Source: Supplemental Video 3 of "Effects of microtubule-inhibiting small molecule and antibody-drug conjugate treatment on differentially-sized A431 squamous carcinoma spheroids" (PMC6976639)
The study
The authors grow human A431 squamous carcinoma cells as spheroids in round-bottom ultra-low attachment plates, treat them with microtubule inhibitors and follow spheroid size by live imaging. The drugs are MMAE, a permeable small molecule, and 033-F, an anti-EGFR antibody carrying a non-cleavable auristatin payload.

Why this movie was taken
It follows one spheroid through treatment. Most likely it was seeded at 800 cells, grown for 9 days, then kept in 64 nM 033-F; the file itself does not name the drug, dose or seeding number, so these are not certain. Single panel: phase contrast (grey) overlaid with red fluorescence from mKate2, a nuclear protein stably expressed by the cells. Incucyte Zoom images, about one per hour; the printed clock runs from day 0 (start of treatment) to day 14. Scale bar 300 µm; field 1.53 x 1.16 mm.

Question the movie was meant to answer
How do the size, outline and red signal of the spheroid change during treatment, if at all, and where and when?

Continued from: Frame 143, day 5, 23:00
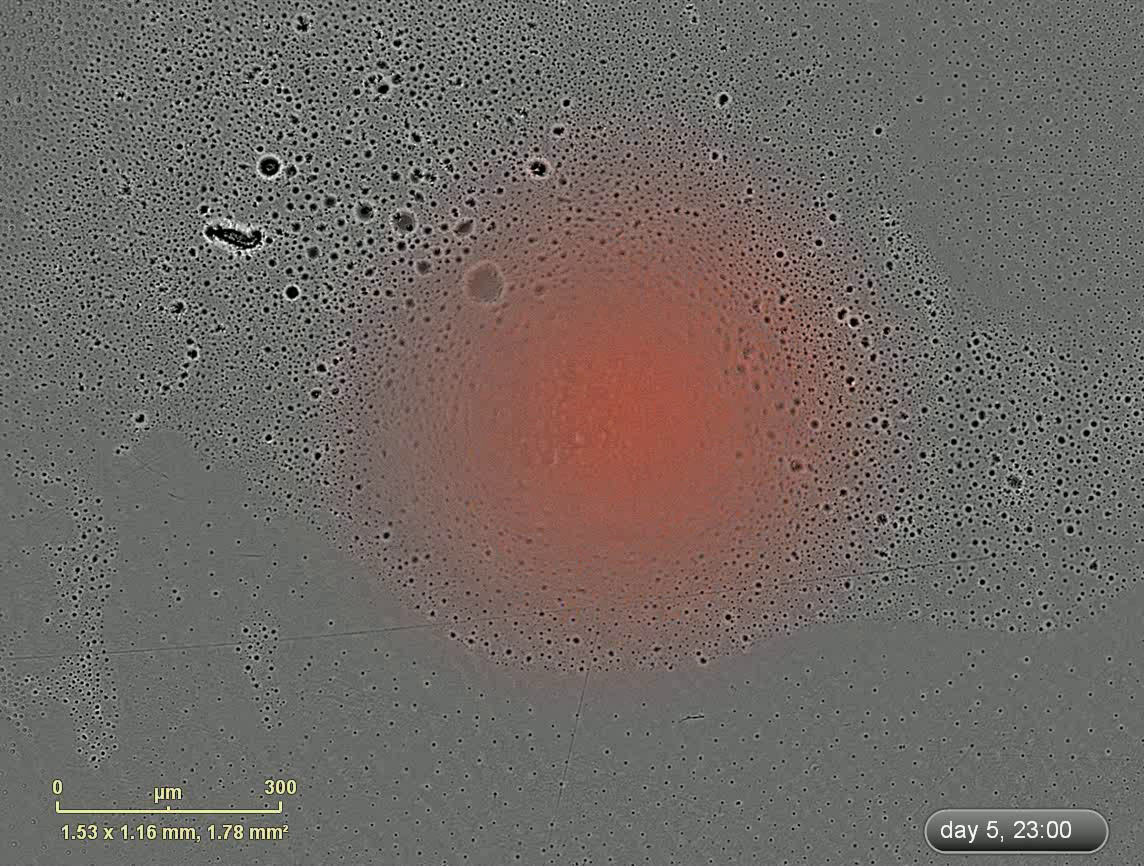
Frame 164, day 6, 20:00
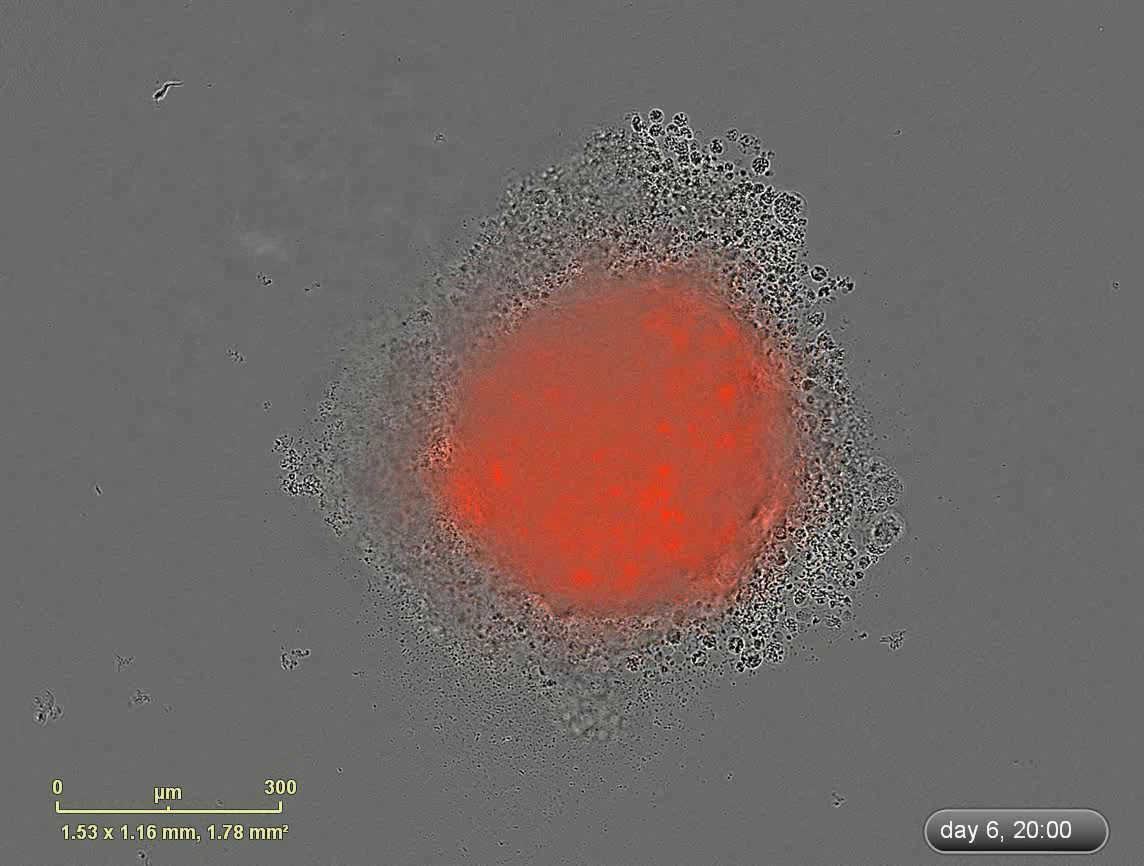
The spheroid's dead-looking outer cells are now loosening from one another and spreading outward, while the inner body stays compact. The shell was about 80 µm thick on its measured flanks at day 4. By 3:00 it is about 160 µm wide above the body, and by 20:00 about 210 µm. A pale clump of rounded cells below also ends up farther out, so the widening is uneven and gradual. Dying cells lose their cell-cell junctions, so they probably slump down the round-bottom well. Growth is unlikely, since the shell is loose, granular and has little mKate2.

The mKate2-positive body narrows to about 460 µm across, some 6-7% less area than at day 5, 22:00. Erosion therefore continues, but at about 20 µm of diameter per day after 3:00 against 30-35 before, so fewer cells may now be reaching a failed mitosis. Nucleus-sized spots persist among dimmer tissue, so many inner cells keep their nuclear reporter, alive or not. On the flank a second large granular cell swells beside the ballooned one by about 7:00; both stay attached, about 45 µm wide. The blurred frames at 8:00-9:00 and 14:00 are again focus on the plate.

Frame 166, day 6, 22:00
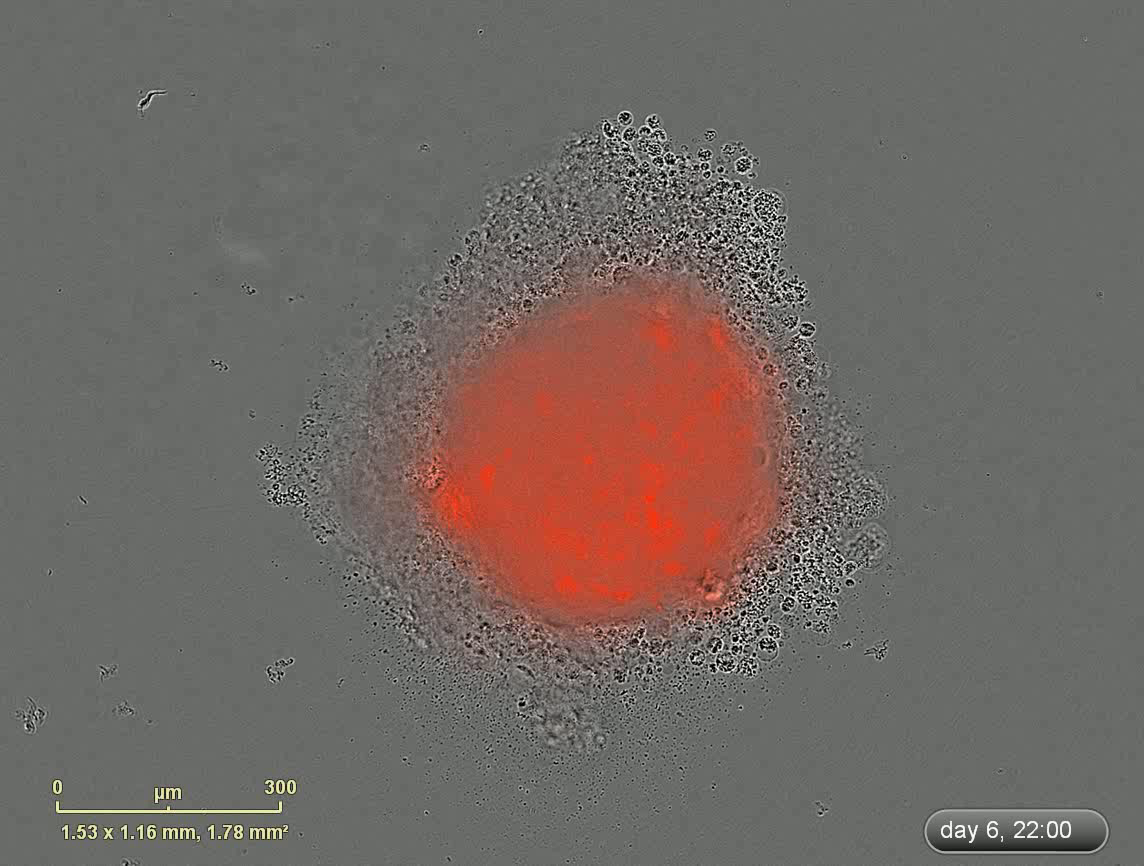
The spheroid does not measurably change over these two hours. Its mKate2-positive body still spans about 465 by 465 µm, and most bright patches keep their arrangement, so there is no sign of further erosion, reporter loss or internal rearrangement. The shell above remains about 220 µm wide, within error of before, so the slumping of dead-looking cells is too slow to resolve here. The whole aggregate shifts with the loose debris, which is drift rather than cell movement; the 21:00 frame is again focused on the plate.

One small difference lies on the body's edge, on the same side as the ballooned cell: a rounded, mKate2-positive lump now stands out. It may be a cell or cluster detaching from the body, but a ridge was visible nearby earlier and the focal plane has changed, so it is not yet a confirmed event. The ballooned cell remains attached. Its paler look is shared by blurred neighbours, so it does not indicate lysis.

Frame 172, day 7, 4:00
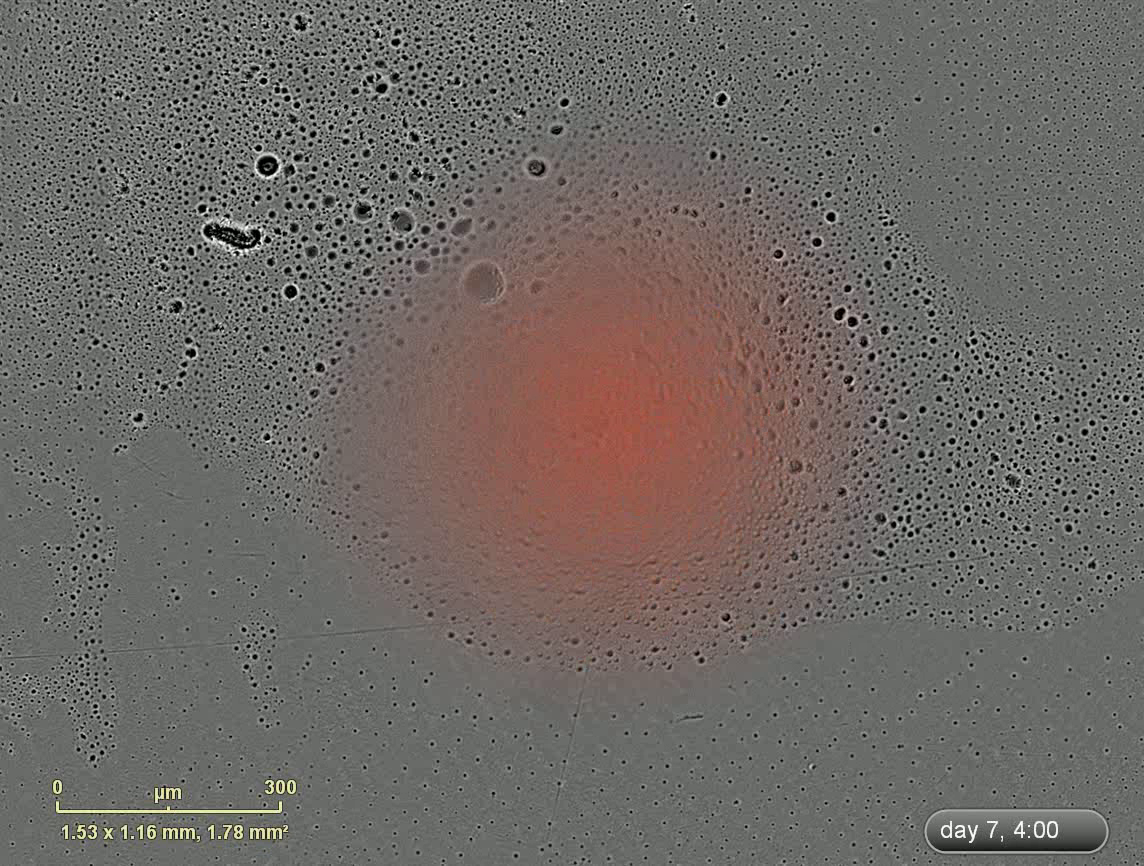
The spheroid holds steady for the five readable hours: a cohesive inner body stays wrapped in loose, dead-looking cells, with no erosion or further slumping large enough to measure in so short a time. At 3:00 the mKate2-positive body spans about 460 by 455 µm and the shell above it is still about 220 µm wide, both within error of 22:00. Bright patches keep their broad arrangement and vary in strength as focus shifts, so they show neither reporter recovery nor loss. Slow loss at the rim could continue below this resolution.

The two swollen cells on the flank lose their distinct outlines from about 0:00, and the clump around them looks flat and pale. They may have collapsed or been lysed, but that part of the shell is also out of focus, so their fate is open.

The lump on the body's edge has not detached. It alternates between bright ridge and dark crevice at the same place, so it was probably a surface fold seen at different focal depths. A small mKate2-positive spot projects from the lower edge at 2:00-3:00, possibly one nucleus being shed, but it cannot be followed.

At 4:00 focus is on the plate again, so the dim haze does not mean dispersal or fading.

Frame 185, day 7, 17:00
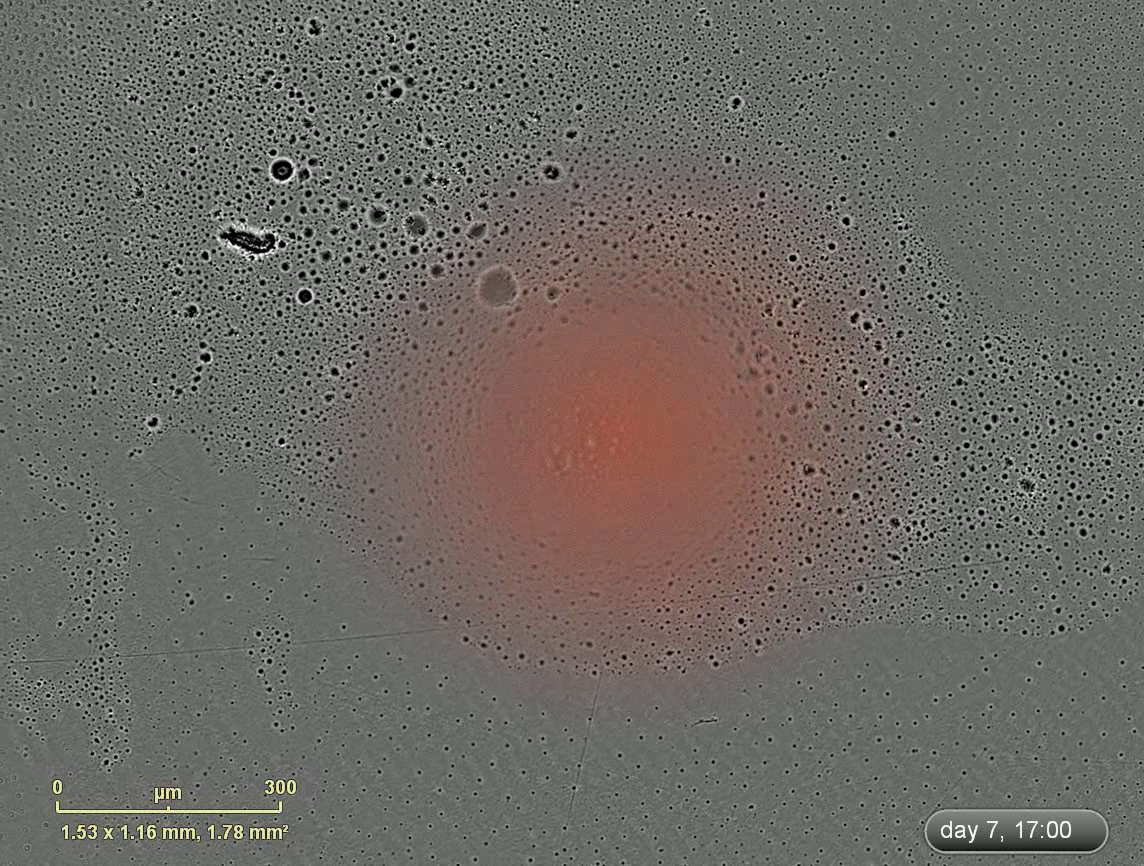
The spheroid's inner mass is still in place, but for these 13 hours its cells cannot be followed, because every frame is focused on the plate rather than on the tissue. The mKate2 signal stays a single, centred haze about 750 µm wide, much as at 4:00. A substantial reporter-bearing mass therefore persists, with no sign of wholesale reporter loss or of the body breaking into widely separated pieces. Modest shrinkage, further slumping of the shell or shedding of single cells could all go unseen.

The haze does fade: it carries about 7% less total mKate2 by 17:00, with a peak about 10% dimmer. The plate stays about equally sharp, so a focus shift does not readily explain this. Cells are therefore probably still losing nuclear reporter at about the slow rate of the past day, whether through death at the rim or fading throughout. Persisting signal does not tell living inner cells from dead ones that still hold their reporter.

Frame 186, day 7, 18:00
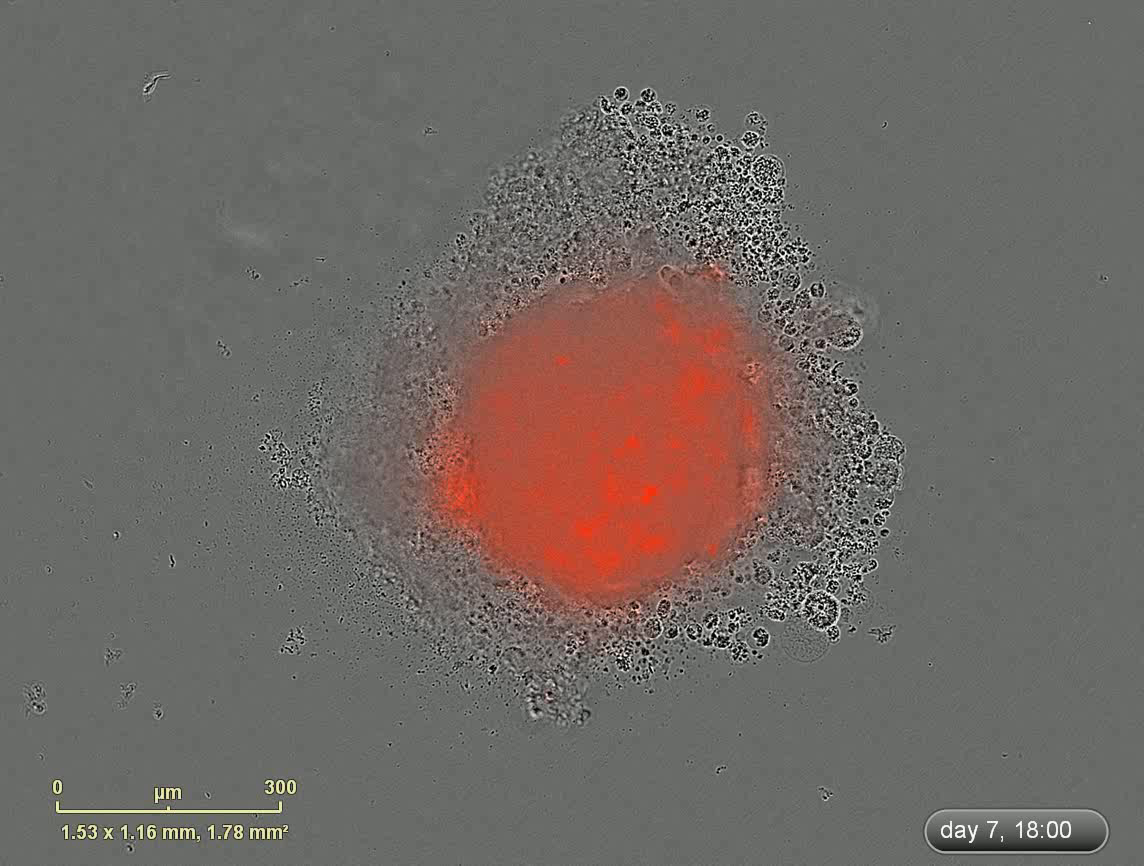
The spheroid is intact again in this readable frame, and its inner body has kept eroding out of view. The return of sharp mKate2 is refocusing, so the useful comparison is with 3:00. The mKate2-positive body is now about 435-440 µm across against 450-455, some 6-7% less area over 15 hours. That matches the slower pace since day 6 and the fading seen while the tissue was out of focus. Slow-cycling cells may still be reaching a failed mitosis, or already dying cells may be losing their reporter; the frame cannot say which.

Dead-looking shell cells have spread further, to about 250 µm above the body and nearly 200 µm on both flanks, probably still slumping. Two granular spheres 40-50 µm wide stand on the shell's rim, one high on the flank and one lower, where none was visible at 3:00. They are probably newly swollen dying cells, or cells carried into view as the shell spread, and cannot be matched to the earlier ballooned cell. Beside one lies a pale, thin-edged disc, possibly the ghost of a lysed cell or a large bleb.

Bright mKate2 clusters persist mainly in the body's lower half and along its edges, so nuclear reporter loss remains patchy.

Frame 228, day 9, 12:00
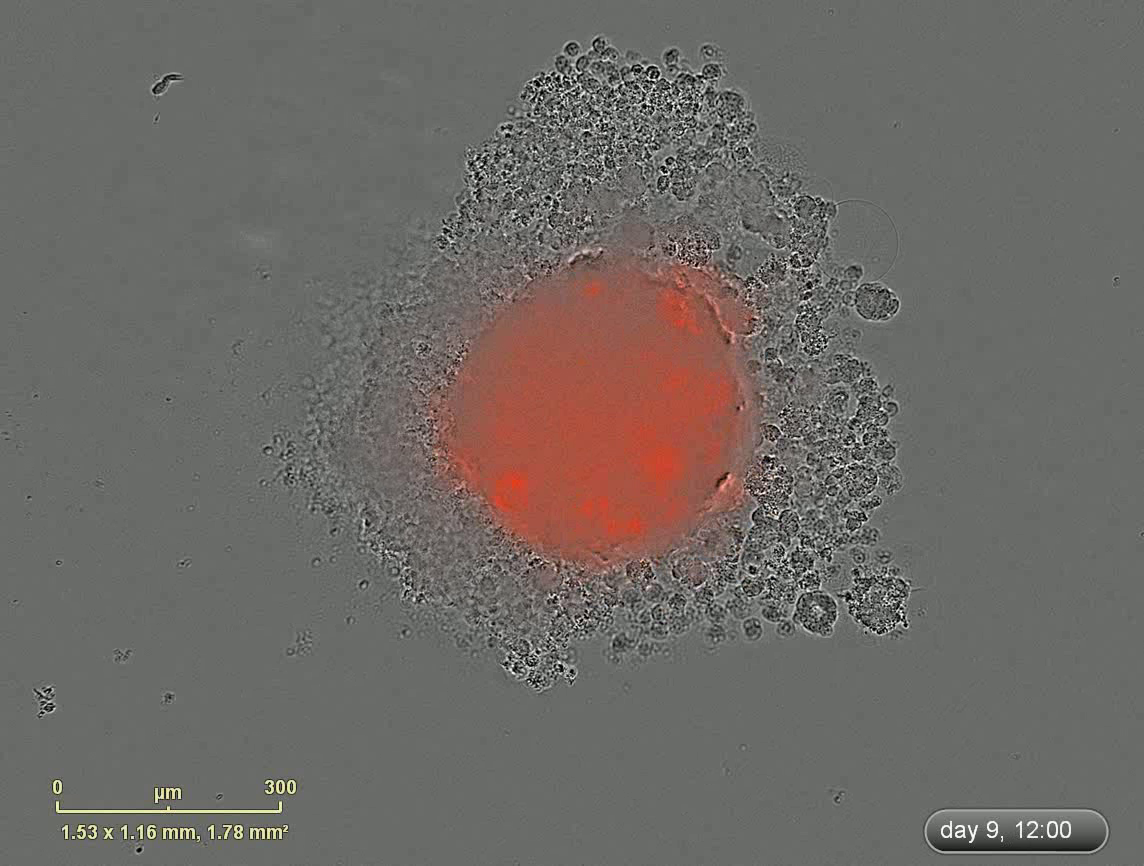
The spheroid is still eroding slowly, and surviving mKate2 is being confined to fewer places. The mKate2-positive body goes from about 430 µm across at day 8, 15:00 to about 400 by 415 µm. Over the whole interval it narrows by about 20 µm a day, against 30-35 early on. The body also dims over successive frames, and its scattered nucleus-sized spots give way to a few clusters near its edge. Nuclei are probably lost or degraded throughout the accessible layers, though focus also softens spots.

On the upper flank, a dark crevice now separates a dimly mKate2-positive flap from the body, so the outer layer may be peeling as junctions fail. Similar folds came and went before.

In the shell, a roughly 100 µm thin-edged body appears between 21:00 and 22:00 on day 8, beside the lower of the two granular spheres. Specks in the mKate2 channel fill it for about three hours, then fade, and are gone by about 3:00. It stays granular and is ragged by 12:00. This fits a dying cell or cluster that swells and ruptures, exposing and then losing nuclear fragments, though the specks could be fluorescent debris.

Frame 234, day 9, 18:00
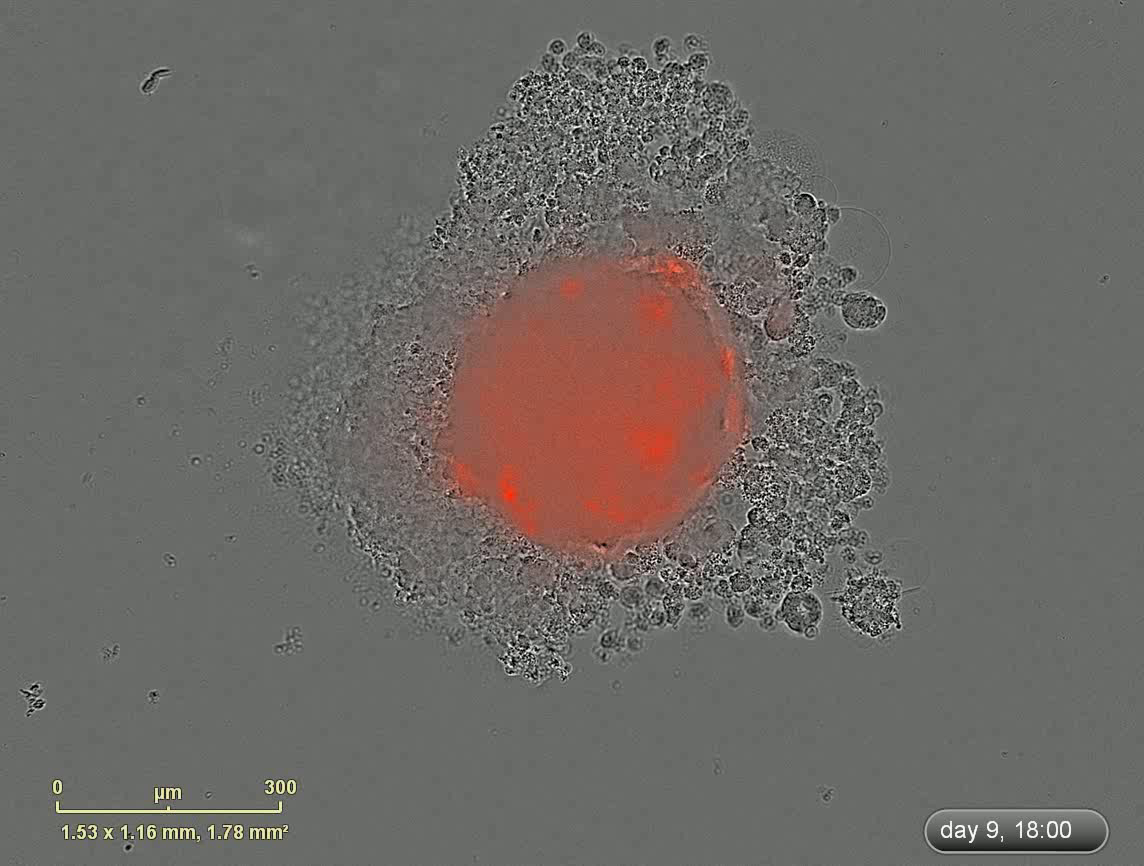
The spheroid has probably just lost a small piece of its surface. In the previous frame, a dimly mKate2-positive flap lay against the body's upper flank behind a dark crevice. By 13:00 a separate reporter-positive lump sits in the shell just beyond that place, and it stays there through 18:00, about 35 by 55 µm. This supports peeling as junctions fail, although the hourly frames do not trace the flap into the lump. The lump could be a few cells or one swollen cell. Dark crevices farther along that edge last about an hour and close, so they are folds.

The mKate2-positive body is now about 390 by 400 µm, unchanged within error. Its bright clusters appear to turn together by a few degrees relative to the shell, which would suggest weak attachment to it. A thin mKate2 streak strengthens along the peeling side from 16:00. That is probably reporter-bearing edge tissue tilting into view or focus, not renewed expression.

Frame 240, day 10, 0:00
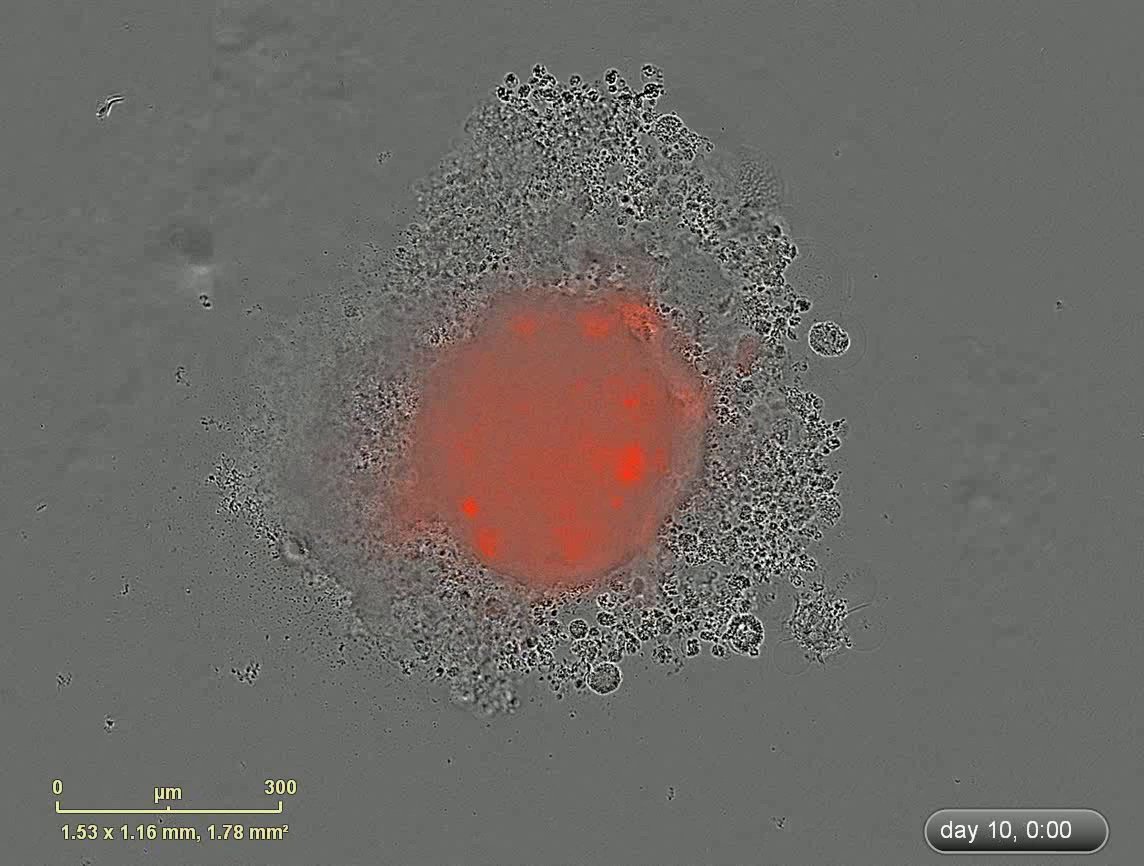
The spheroid's inner body holds its size but keeps turning inside its dead-looking shell. It spans about 380 by 400 µm, within error of six hours ago, so slow erosion is not resolved here. The main mKate2 clusters shift together, by roughly 6-8° since 18:00, while the shell shows no matching turn and both the detached lump and the large granular cell on the upper rim keep nearly the same position relative to the body's centre. This strengthens the earlier hint that failing junctions leave the core poorly anchored. Gentle fluid movement or settling could turn it; living cells need not be driving it.

A bright patch on the peeling flank does not follow the turn, so that tissue may already be partly separate. The edge streak beside it softens into a dim ridge after the focus shifts at 19:00, supporting a view effect rather than changed expression.

The shed lump stays in place and dims at the end, perhaps through reporter loss or defocus. In the lower shell, a granular sphere about 45 µm wide is clear from 20:00; it is probably a swollen dying cell, though refocusing may simply have revealed it.

